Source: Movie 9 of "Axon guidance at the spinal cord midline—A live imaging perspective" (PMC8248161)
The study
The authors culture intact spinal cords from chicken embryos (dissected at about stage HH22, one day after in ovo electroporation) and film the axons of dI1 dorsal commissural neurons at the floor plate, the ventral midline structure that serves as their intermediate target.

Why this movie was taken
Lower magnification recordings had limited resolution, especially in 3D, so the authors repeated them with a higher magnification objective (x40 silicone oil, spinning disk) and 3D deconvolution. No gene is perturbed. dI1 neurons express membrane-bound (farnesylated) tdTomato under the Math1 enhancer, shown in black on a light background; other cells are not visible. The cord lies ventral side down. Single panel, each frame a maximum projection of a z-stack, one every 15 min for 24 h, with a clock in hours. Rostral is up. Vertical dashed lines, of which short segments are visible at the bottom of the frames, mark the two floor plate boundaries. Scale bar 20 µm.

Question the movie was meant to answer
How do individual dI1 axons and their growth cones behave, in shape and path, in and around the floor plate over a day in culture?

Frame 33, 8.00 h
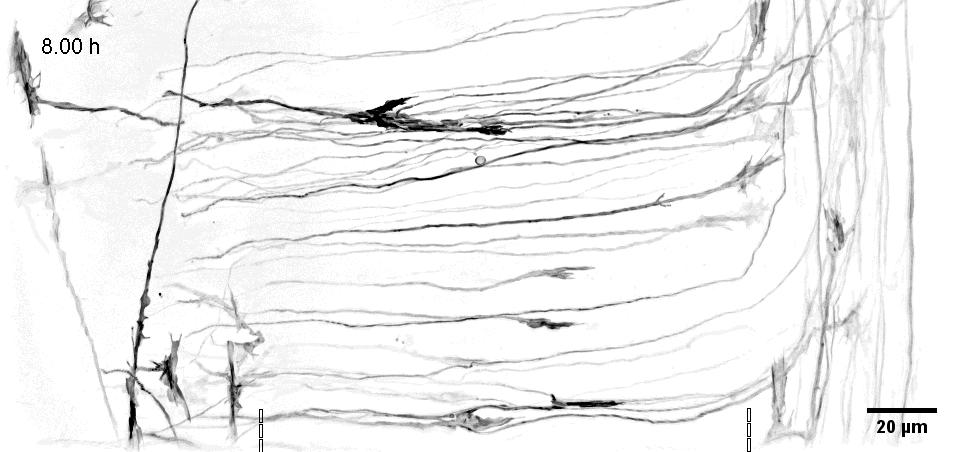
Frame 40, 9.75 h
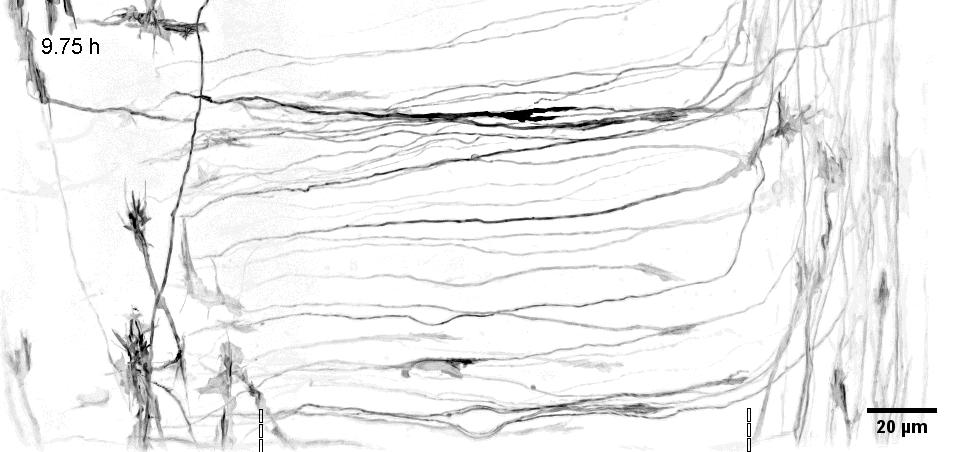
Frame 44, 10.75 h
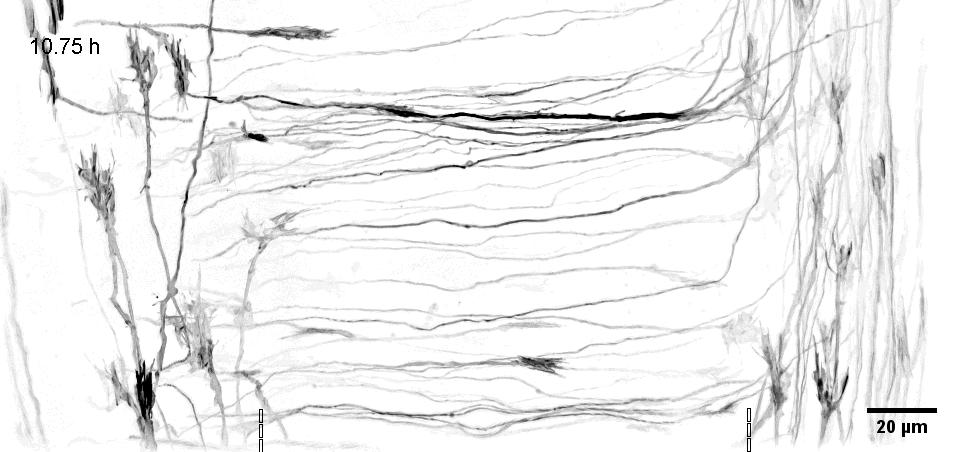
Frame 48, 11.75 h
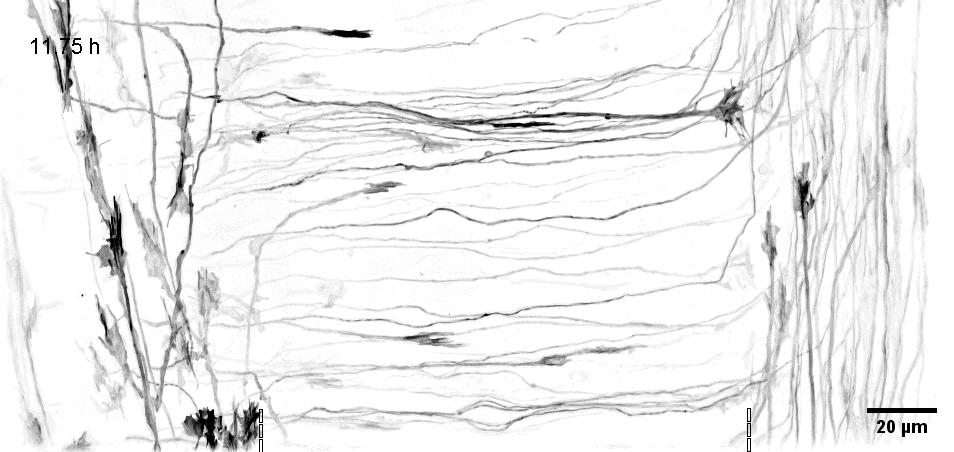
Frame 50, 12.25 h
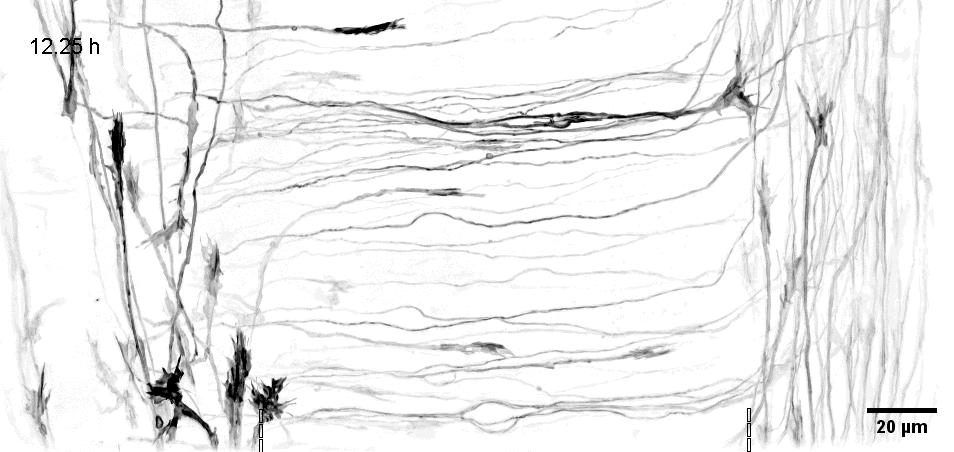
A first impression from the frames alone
Entry-side behaviour shifts with time: early arrivals mostly enter, later ones mostly turn rostral on the same side. In the first 7-8 h, most growth cones seen at the entry border go into the floor plate and the entry-side field is almost empty of longitudinal axons. From about 9 h, rostral climbers increasingly dominate there. By 18-24 h a dense entry-side tract exists, while only occasional new growth cones cross. The background describes commissural axons and does not predict such a change. Inference: later dI1 neurons may be biased to an uncrossed fate, or the floor plate may become less permissive with age or culture time. Accumulation of shafts explains the density but not the apparent change in what new arrivals do.

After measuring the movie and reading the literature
Uncrossed dI1 axon tract forms after crossing begins
In cultured chick spinal cord, labelled dI1 axons mostly cross the midline at first, and a tract that stays on its own side builds up hours later; this fits the known, later-born uncrossed class of dI1 axons, and crossing does not shut down in every cord.

The test that would settle the reader's claim, the fate of every arriving growth cone, could not be run: most climbers enter the frame already longitudinal and the movie is projected. What can be said is narrower.

Seen in 3 of 3 24-h movies opened: an entry-side longitudinal tract that is almost absent at first and builds over hours. In Movie 9, profiles rise from 2-3 at 4 h to 15-19 at 23.5 h, and growth-cone arrivals at one line go from about 0 in the first four hours to about 10 at 16-20 h, before dropping at 20-24 h. This is more than accumulation of old shafts.

Seen in 2 of 3: fewer floor-plate entries later. Movie 9 falls from about 9 to 2 per four hours and Movie 1 also falls, but Movie 4 rises. The Movie 9 fall is exaggerated by fading of the floor-plate signal, about threefold.

Not shown: that arrivals change their choice. Profile counts are similar at all levels of the field, so most climbers turned somewhere more caudal and pass through. Crossing counts are local while climber counts integrate a long stretch of cord, so the ratio shifts even if each axon's choice does not. Medial drift of about 2 µm per hour adds to this. At least two border climbers later enter the floor plate.

Post-crossing axons from the other side are excluded as a bulk source: motion in the floor plate is rightward in all four periods, and mirrored and reversed controls flip the sign. A floor plate that becomes less permissive is disfavoured by Movie 4, by unchanged crossing times and by fixed HH25 cords, but one contrary cord does not exclude it.

The source names the tract as a Math1-positive ipsilateral population, clear after about 12 h. Figures 9 and 10 add nothing on it. The nearest opened paper describes ipsilateral chick dI1 axons as a later-born class that turns rostral before the floor plate.

I conclude that Movie 9 most likely shows sequential arrival of two known dI1 classes, enlarged by geometry and fading. Timing of the tract is seen; class identity, birth order and cause are inferred. The first reader's uncrossed-fate suggestion is therefore plausible and already in print; the changing-floor-plate suggestion is not supported. Little is left as new beyond rough hourly counts.

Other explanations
1. Floor plate less permissive with age or culture time: about 7%. For: entry falls in Movies 9 and 1 (2 of 3). Against: Movie 4 has about 2 entries in 0-8 h and about 4, 4, 2-3 and 6 in the next 4-h bins; crossing time does not lengthen (source Fig. 7i); cords fixed at HH25 show the same tracts. One contrary cord weakens but does not exclude it.
2. Geometry and display alone (axons from caudal levels, medial drift, FP fading): about 10%. For: equal counts at all levels, drift, fading. Against: arrivals start near zero in all three cords.
3. Post-crossing axons from the other side: about 1%. Run as a test: lagged correlation of newly appearing signal in the FP is 0.10-0.17 rightward and -0.03 to -0.08 leftward in all four 6-h bins; the mirrored image and the time-reversed movie both flip the sign, so the measure would detect a bulk of left-movers. It could miss a rare one; the kymographs show one short leftward excursion at y 265-290, about 12-13 h, near the entry side, which could be a withdrawal. Electroporation of Math1 alone was unilateral.
4. Culture artefact: about 2%; same tracts in vivo.

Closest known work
Nearest: PMC3639936 (Phan & Butler 2013; opened in passages). Chick Math1 dI1 axons: commissural 'early born', and 'a later born class of axons that project ipsilaterally, turning rostrally before reaching the FP'. Same: order, path, side. Differs: fixed tissue, statement cited to earlier work, no hourly arrivals. Left as new: only the rough hour-scale arrival counts here.
PMC2704203 (chick, 2009; opened in passages): dI1 ipsi and comm differ in soma position and Lhx2/Lhx9; mostly rostral. Differs: fixed E6 open-books.
PMC8263054 (mouse Robo2, 2021; opened in passages): Robo2 enriched in dI1i, Robo3 in dI1c. Differs: mechanism, not timing.
PMC3064494 (Phan et al. 2010): tried, not available in the open collection.

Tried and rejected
Automatic growth-cone detector marked shafts and missed the darkest cones; discarded. Phase correlation of the FP gave unstable shifts; drift measured on shafts instead. Gain 3 display erased dim FP axons. Ridge counts at FP x=320 fall late (22 to 7) with local fading and were not used as evidence of loss. Ridge counts in Movie 1 saturate at about 4 per line and underestimate its tract.

